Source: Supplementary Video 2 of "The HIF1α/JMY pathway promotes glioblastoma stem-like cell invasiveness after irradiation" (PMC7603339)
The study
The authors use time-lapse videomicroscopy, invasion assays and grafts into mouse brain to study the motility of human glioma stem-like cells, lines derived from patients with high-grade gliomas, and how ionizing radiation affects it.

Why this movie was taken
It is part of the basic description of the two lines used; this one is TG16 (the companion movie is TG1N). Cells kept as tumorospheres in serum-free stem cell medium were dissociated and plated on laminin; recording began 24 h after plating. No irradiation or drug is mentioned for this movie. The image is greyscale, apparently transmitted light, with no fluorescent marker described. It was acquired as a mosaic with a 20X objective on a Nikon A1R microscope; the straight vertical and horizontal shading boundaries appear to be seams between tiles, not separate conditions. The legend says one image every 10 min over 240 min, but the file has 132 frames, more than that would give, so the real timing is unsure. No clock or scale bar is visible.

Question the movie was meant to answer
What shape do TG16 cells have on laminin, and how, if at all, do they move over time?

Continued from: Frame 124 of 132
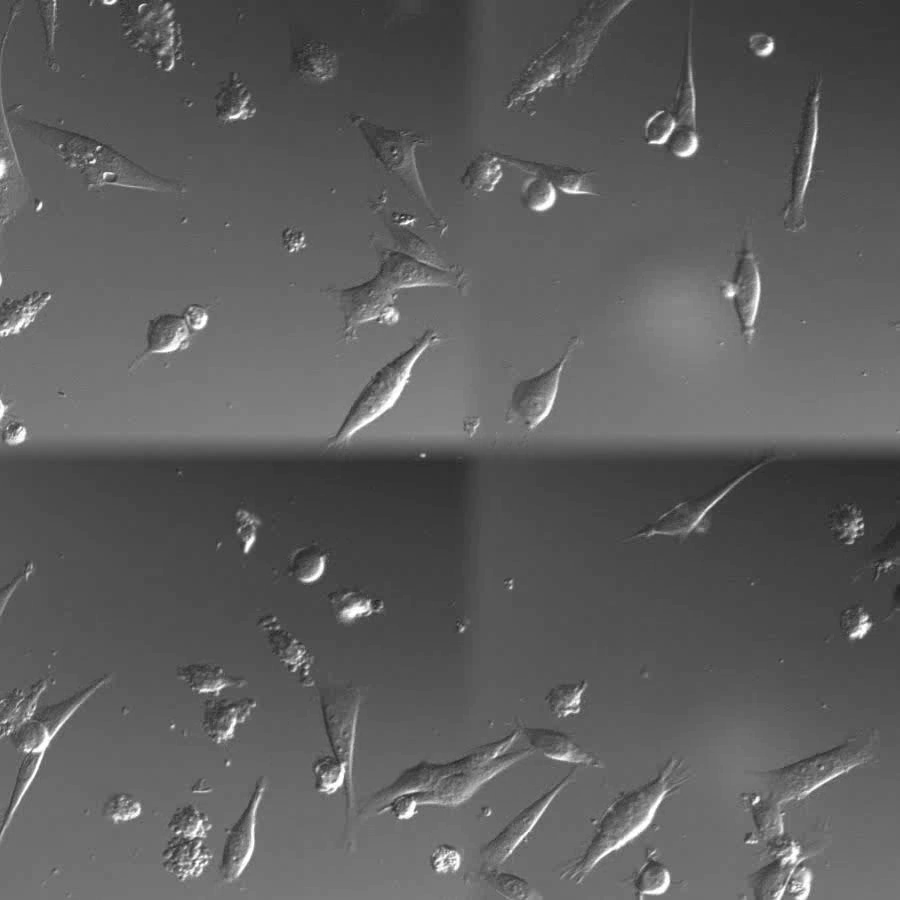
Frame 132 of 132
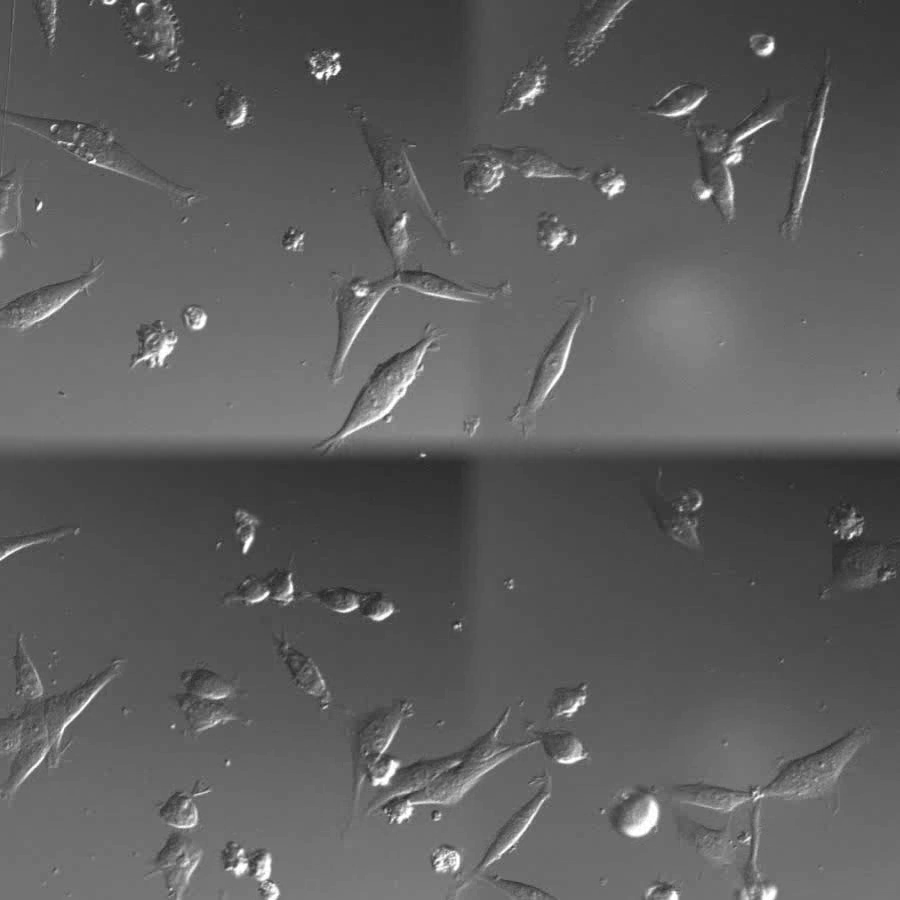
The TG16 population ends the movie proliferating as well as migrating. The neighbouring spindle that rounded by frame 124 stays smooth through 126, is replaced by two equal blebbing bodies by 127, and these smooth, then put out spikes by about 130. No other cell was seen joining it, so this is among the clearest divisions here; the spikes probably mark new integrin contacts. At lower left, a spindle rounds at 128 and gives way to rough bodies at 132, a second candidate. The large spindle at lower right is a sphere by 130, its outcome unseen.

Blebbing remains a cycle: two stacked cobbled cells smooth by 127, roughen by 129 and are smooth again at 132, probably as cortical tension rises and falls.

Elsewhere, the flat overlapping cells in upper centre narrow into spindles touching at one point, while an upper-right spindle crawls into its neighbours. On laminin, then, TG16 shape is transient: spindle, triangle and ball interconvert, with frequent turns and brief contacts.

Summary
TG16 cells are glioma stem-like cells that crawl mostly singly on laminin by repeatedly gripping, stretching and letting go, and they keep dividing while they do so. In other glioma cells, adhesion clutches and myosin II set the traction for such cycles (PMC6345402); nothing is labelled here. Times are frame numbers because the interval is uncertain.

At frame 1 the sparse population already mixes spindles, triangles and balls. By frame 8 triangles and spindles interconvert as cells travel about a body length, and by 34 some cells round up, shift and re-extend, apparently hopping. A rounded cluster flattens onto the laminin by 29, partly rounds again by 45, and later yields bodies that follow a long process (67–80). Contacts form, stretch and break repeatedly (41–95).

Blebbing comes and goes throughout; it often resolves, but some cells stay cobbled for many frames. Smooth spheres give way to paired blebbing bodies many times (8, 24, 77, 94, 104, 107, 108, 113, 118 and 127), and several pairs then respread as two cells, so division is well supported. By 132 many spread cells remain, several in contact. Some round bodies move too fast for crawling and probably drift.

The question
TG16 cells have no single fixed shape. Adherent cells are mainly elongated, either bipolar spindles or triangles with two or three pointed processes, and they pass through rounded or blebbing states (frames 1, 29, 67, 85, 132). They do move: mostly as individuals, unevenly, with frequent pauses, turns and reversals. Frames 8, 12, 18–45 and 80–89 show this best. One cell followed by eye from frame 1 to 124 went back and forth and finished within about one cell length of its start, so motion need not mean lasting displacement.

The movie answers the shape question clearly and the movement question partly. With no scale bar and uncertain timing it gives no speed, persistence was not measured across the population, identities are sometimes lost between frames, and drift mimics travel. The divisions do hint at the timing: the smooth round phase before a probable split lasts 2–10 frames, typically about 5. At 10 min per image that is about 50 min, near the 30–52 min of mitosis in two other human lines (PMC3180452); squeezing 132 frames into 240 min would make it about 9 min. The film therefore probably covers most of a day. It cannot show which molecules drive movement.

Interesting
1. Severe blebbing often reverses and does not stop division. One cobbled cell flattened at frame 80, was cobbled again by 81, rounded at 100 and was two bodies by 108. This could reflect fluctuating contractility, weak membrane–cortex attachment, or stress from imaging; the companion TG1N movie, looked at by eye, has few such cells, which favours a trait of TG16. In human embryonic stem cells, reversible blebbing needs myosin II and is damped by laminin adhesion (PMC6414319). Reversibility is fairly certain; the cause is not. Test with myosin or ROCK inhibition, a membrane–cortex linker reporter, a death dye and reduced light.

2. Touching cells separate, yet often meet again (41–62, 76–95). The best-followed pair spread from one blebbing group, so they may be sisters. Brief repulsion plus residual adhesion could disperse cells while keeping them near one another. Confidence is moderate for the pattern and low for the mechanism, since chance meetings could explain it. Test by tracking many collisions, sisters and strangers separately, against simulated random encounters, then perturbing N-cadherin or Eph signalling.

3. Cells may carry attached bodies while crawling (33–76 and later). One small rough body that had sat still for 32 frames moved off with the first cell to reach it. The cargo could be dying cells, debris or living neighbours, so towing might spread non-motile cells or precede engulfment. Confidence is moderate that some co-movement is towing. Test with mixed membrane labels, viability dyes and confocal stacks.

